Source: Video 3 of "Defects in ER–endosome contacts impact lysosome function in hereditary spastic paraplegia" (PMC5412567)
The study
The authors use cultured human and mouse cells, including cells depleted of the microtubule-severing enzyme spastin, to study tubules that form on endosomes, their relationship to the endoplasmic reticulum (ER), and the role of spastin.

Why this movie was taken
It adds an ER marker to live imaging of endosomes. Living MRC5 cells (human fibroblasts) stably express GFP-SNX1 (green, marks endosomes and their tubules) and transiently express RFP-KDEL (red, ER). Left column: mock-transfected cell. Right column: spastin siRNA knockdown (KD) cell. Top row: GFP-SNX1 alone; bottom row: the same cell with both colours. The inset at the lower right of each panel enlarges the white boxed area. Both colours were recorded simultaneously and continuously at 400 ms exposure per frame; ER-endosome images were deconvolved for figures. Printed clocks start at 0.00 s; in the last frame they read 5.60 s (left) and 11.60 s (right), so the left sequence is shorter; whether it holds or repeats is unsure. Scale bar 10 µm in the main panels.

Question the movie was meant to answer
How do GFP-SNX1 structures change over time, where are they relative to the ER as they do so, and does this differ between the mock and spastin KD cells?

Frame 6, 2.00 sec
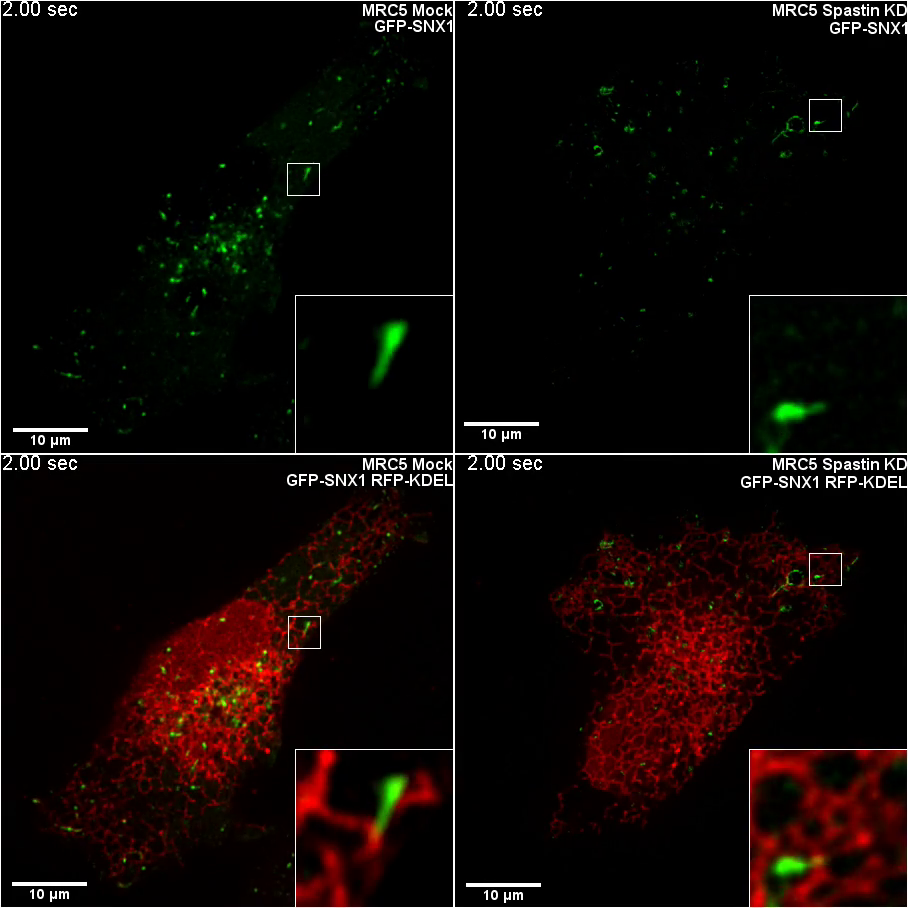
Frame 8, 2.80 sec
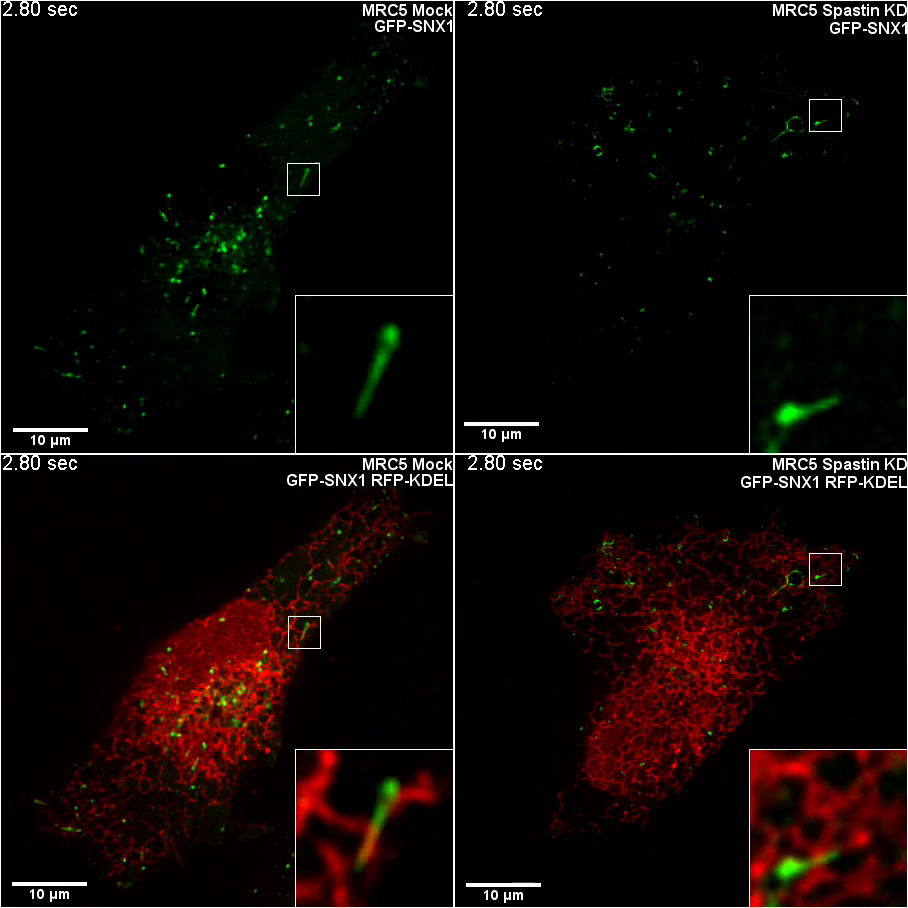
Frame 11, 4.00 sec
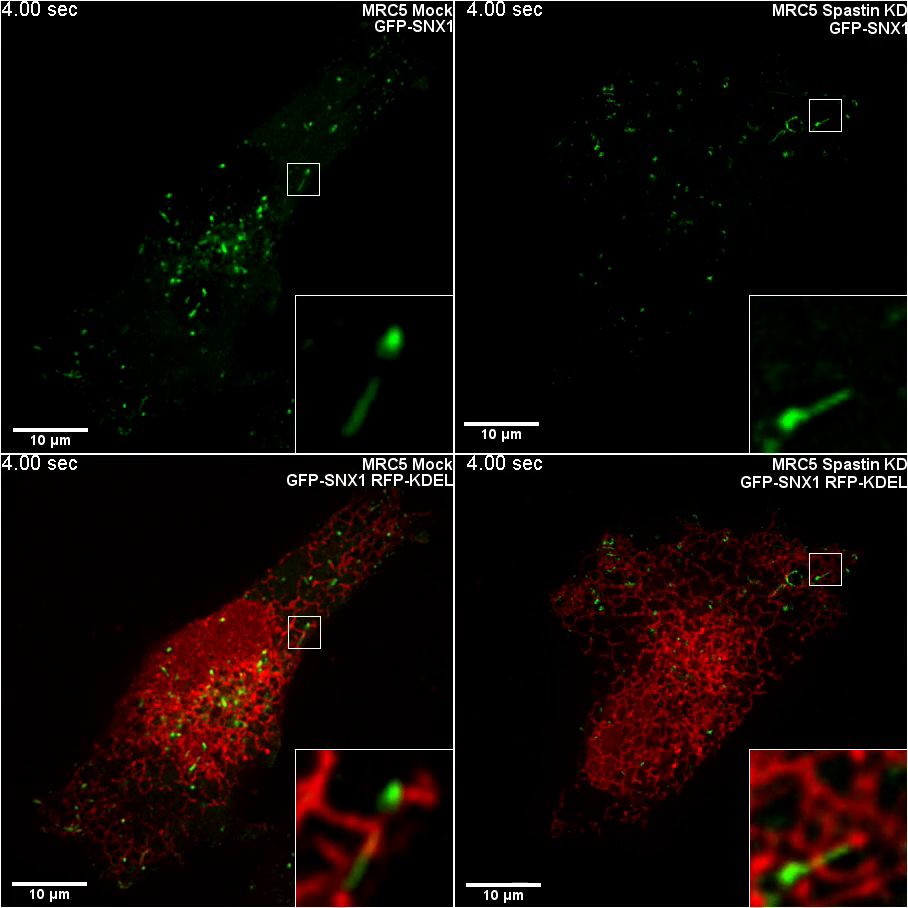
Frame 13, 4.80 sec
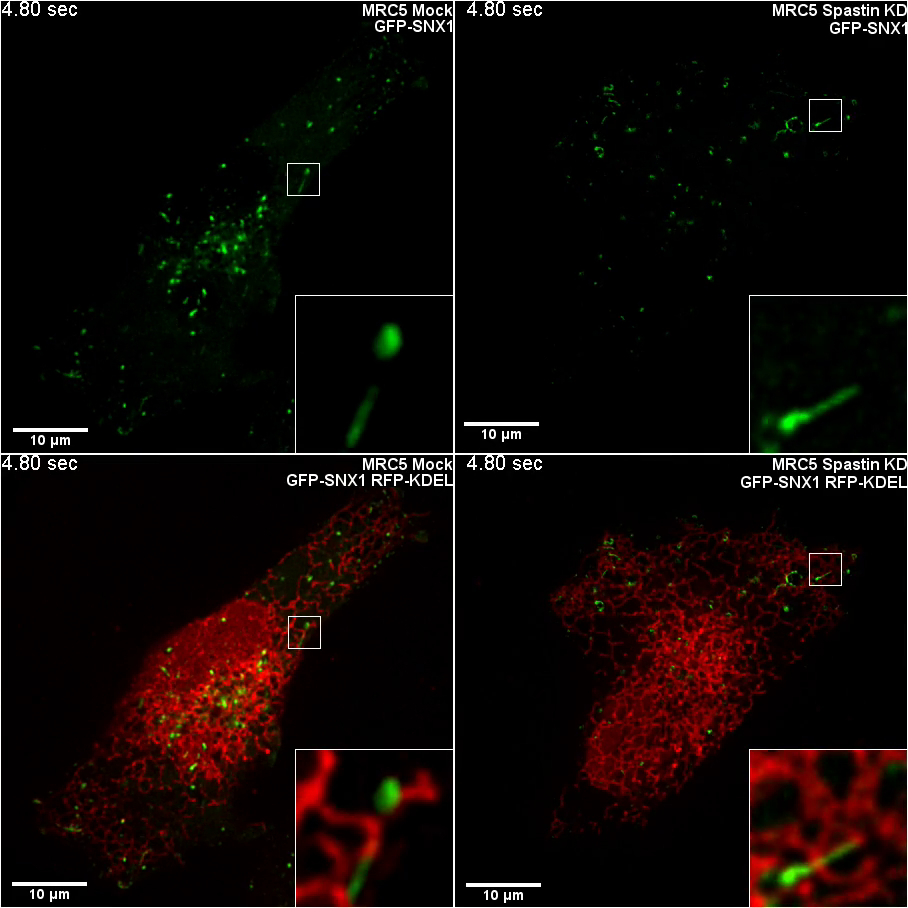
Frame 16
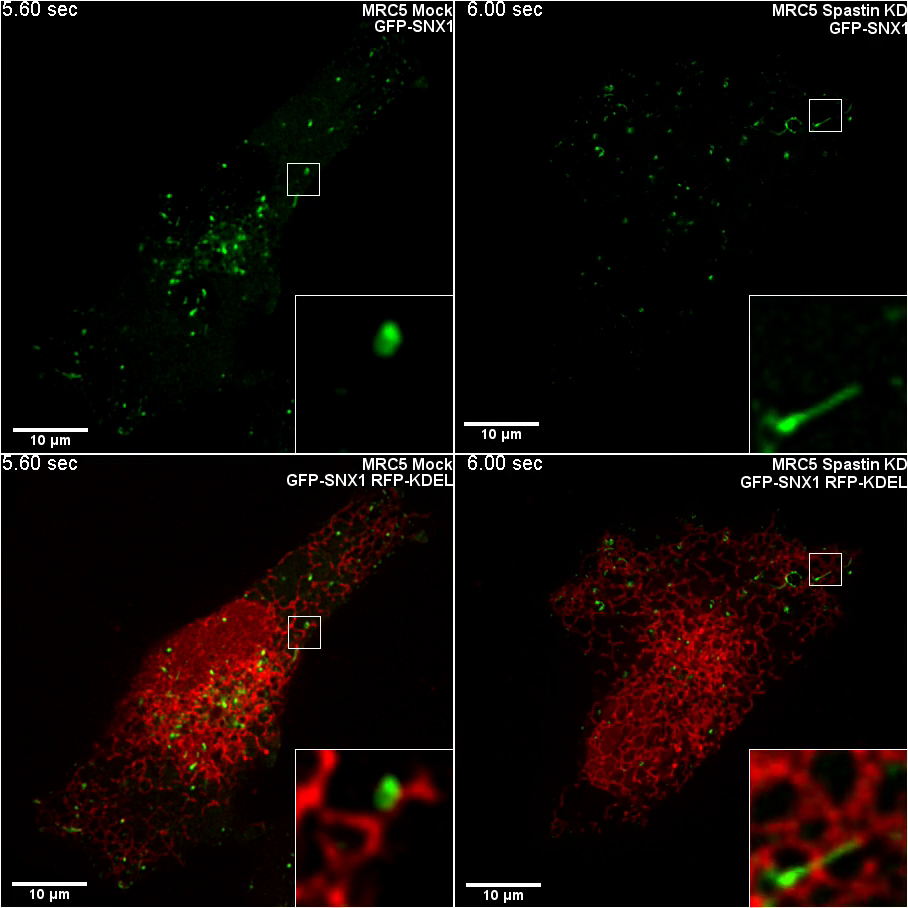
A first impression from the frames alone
The mock carrier may separate in two stages, with a coat-free neck that lasts about 1 s after the SNX1 gap opens. The SNX1 gap appears by 4.00 s, but the rod then stays in line with its parent and slides only slightly until 4.80 s. At 5.20 s the rod jumps away. In that same frame the parent, which had rounded up, grows a small lobe on the side facing the departing rod, and by 5.60 s it is compact again. A parent that deforms toward the carrier just as the carrier escapes is what a thin, SNX1-free membrane neck would produce if it were pulled and then snapped. The notes date fission to 4.00 s. If the real cut is near 5.20 s, the mock tubule's attached life is longer and the twofold difference from the knockdown tubule shrinks. Alternatives are a second bud, shape relaxation after fission, or a neighbouring endosome briefly overlapping.

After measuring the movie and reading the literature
Freed endosome tubule pauses before leaving; cause unresolved
In one control cell, a tubule piece that had visibly parted from its endosome waited about one second before running off, and the movie cannot tell whether a thin membrane thread, the neighbouring ER or a late-starting motor held it.

The claim needs proof that membrane bridges the SNX1 gap. That test, a membrane or luminal marker, was not filmed, so the mechanism stays untested. What follows rests on 1 event; pause plus lobe appeared in 1 of 5 fissions examined.

What is seen. In the mock cell a GFP-SNX1 tubule narrows where it meets an ER tubule, and its signal parts between 3.60 and 4.00 s. The freed rod then waits: its centre is 2.33, 2.19 and 2.43 µm from the parent at 4.00, 4.40 and 4.80 s, then 3.48 and 4.42 µm. At 5.20 s, as it leaves, the parent shows a separate lobe on that side.

The lobe is weak evidence for a snapped neck. A shoulder is already there during the pause, and brightens from 4.80 s. Two-part shapes near that place occur in five frames before the gap. Total parent light is unchanged when the lobe forms, so a visiting vesicle is unlikely. The lobe points 16 degrees off the rod's path. The KD parent also becomes two-part well after its rod has left.

Is there a thread? The inset gap is zero, but black is clipped, and the brighter published still shows none at 4 s. Against a clean cut, the main panels keep faint signal in the gap during the pause. It largely fades when the rod leaves, and the blurred inset does not predict it. A soft rod tail, motion smear, haze or compression residue could supply it; the tail is still soft after release. My blur models failed, so this stays open.

Another possible holder is the ER. The rear half-micron of the rod overlaps an ER tubule throughout the pause and largely clears it on departure. Random patches match this in only 2-4% of cases, but tubules are known to break at ER crossings, so overlap is expected and does not show holding.

Comparison events do not settle it. Three of four other carriers move off at once; the Video 1 KD carrier starts slowly. None shows a clear lobe growing toward the carrier, though Video 4's parent outline is irregular just after its split.

Fig. 1B prints these frames without comment, and the legend reports constriction before fission. Coat gaps that leave bare membrane before breakage are known in vitro. I favour a true cut at about 4 s followed by lingering (55%), with a late-breaking neck at 25%. The population difference of about 7.5 against 20 s would survive either way.

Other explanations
1. SNX1-poor membrane neck until about 5.2 s (the finding), about 25% (raised from 20% after). For: faint main-panel gap signal in frames 11-13 that fades at departure, backward step, alignment, lobe timing. Against: inset gap zero (but clipped); Fig. 1B, displayed brighter, shows no thread at 4 s; lobe 16° off line; 0 of 4 other fissions alike. The gap signal could also be a soft rod tail, motion smear in 400 ms, undeconvolved haze or compression residue. The rod tail is still soft in frame 14 after release (13, 15, 22, 28, 33 over about 5 px), so softness alone is not a tether. The rear edge is softer than the front in frames 11-13 (0.65/0.46/0.53 against 0.20/0.28/0.10 µm).
2. Independent new bud or shape change of the parent, timed by chance, about 15%. For: checks. Against: coincidence with departure, n = 1.
3. Passing endosome, about 3%. Against: unchanged parent total.
4. Compression or deconvolution artefact for the pause and lobe, about 2%. Against: both in inset and published still.

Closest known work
Nearest opened: PMC5576516 (Simunovic 2017). Pulled BAR-scaffolded tubes in vitro often show scaffold gaps almost immediately after extension begins, leaving bare membrane that later breaks. Same: a coat gap can precede the cut. Different: endophilin on synthetic tubes, no SNX1, no cell, no ER. What would be left as new is such a delay on an SNX1 tubule in a living cell, which is not demonstrated here.
PMC9303997 (opened): CHMP1B-IST1 tubes sever under pulling, at the scaffold edge; spastin studied; in vitro.
PMC9274145 (opened): endosome bud fission at 2 s intervals, too slow to see a 1 s pause.
PMC5412567 (source, opened): same event, constriction before fission at ER; no staged release.
PMC2714578 (abstract only): retromer SNXs linked to dynein.

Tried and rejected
- Two-body blur fit of the main panel: frame 11 and 13 fits were degenerate, not used. Mirrored-edge prediction: ran into the white box line, not used. Comparison with blurred inset worked, and went against the clean-cut reading.
- ER jerk at release: local red change 10.4 at frames 13-14, within 8.2-17.5 of the other real pairs: none.
- Comparison fissions. Video 1 mock: carrier moves off steadily; parent solidity 0.95-0.98, threshold 90 0.955-0.969. Video 4 mock: moves at once, then slows; parent has one maximum throughout, but its threshold-90 solidity is 0.855, 0.846, 0.906 in frames 56-58, as low as the frame-14 lobe, so solidity alone is not a reliable lobe score. Video 1 KD: carrier moves only about 8 then 3 inset px in the two steps after the gap, a slow start that my first draft wrongly called prompt; parent round, 0.964-0.969. Video 3 KD: moves off at once, 11 then 13 inset px per frame, parks later; parent elongated, two maxima in frames 24-27.

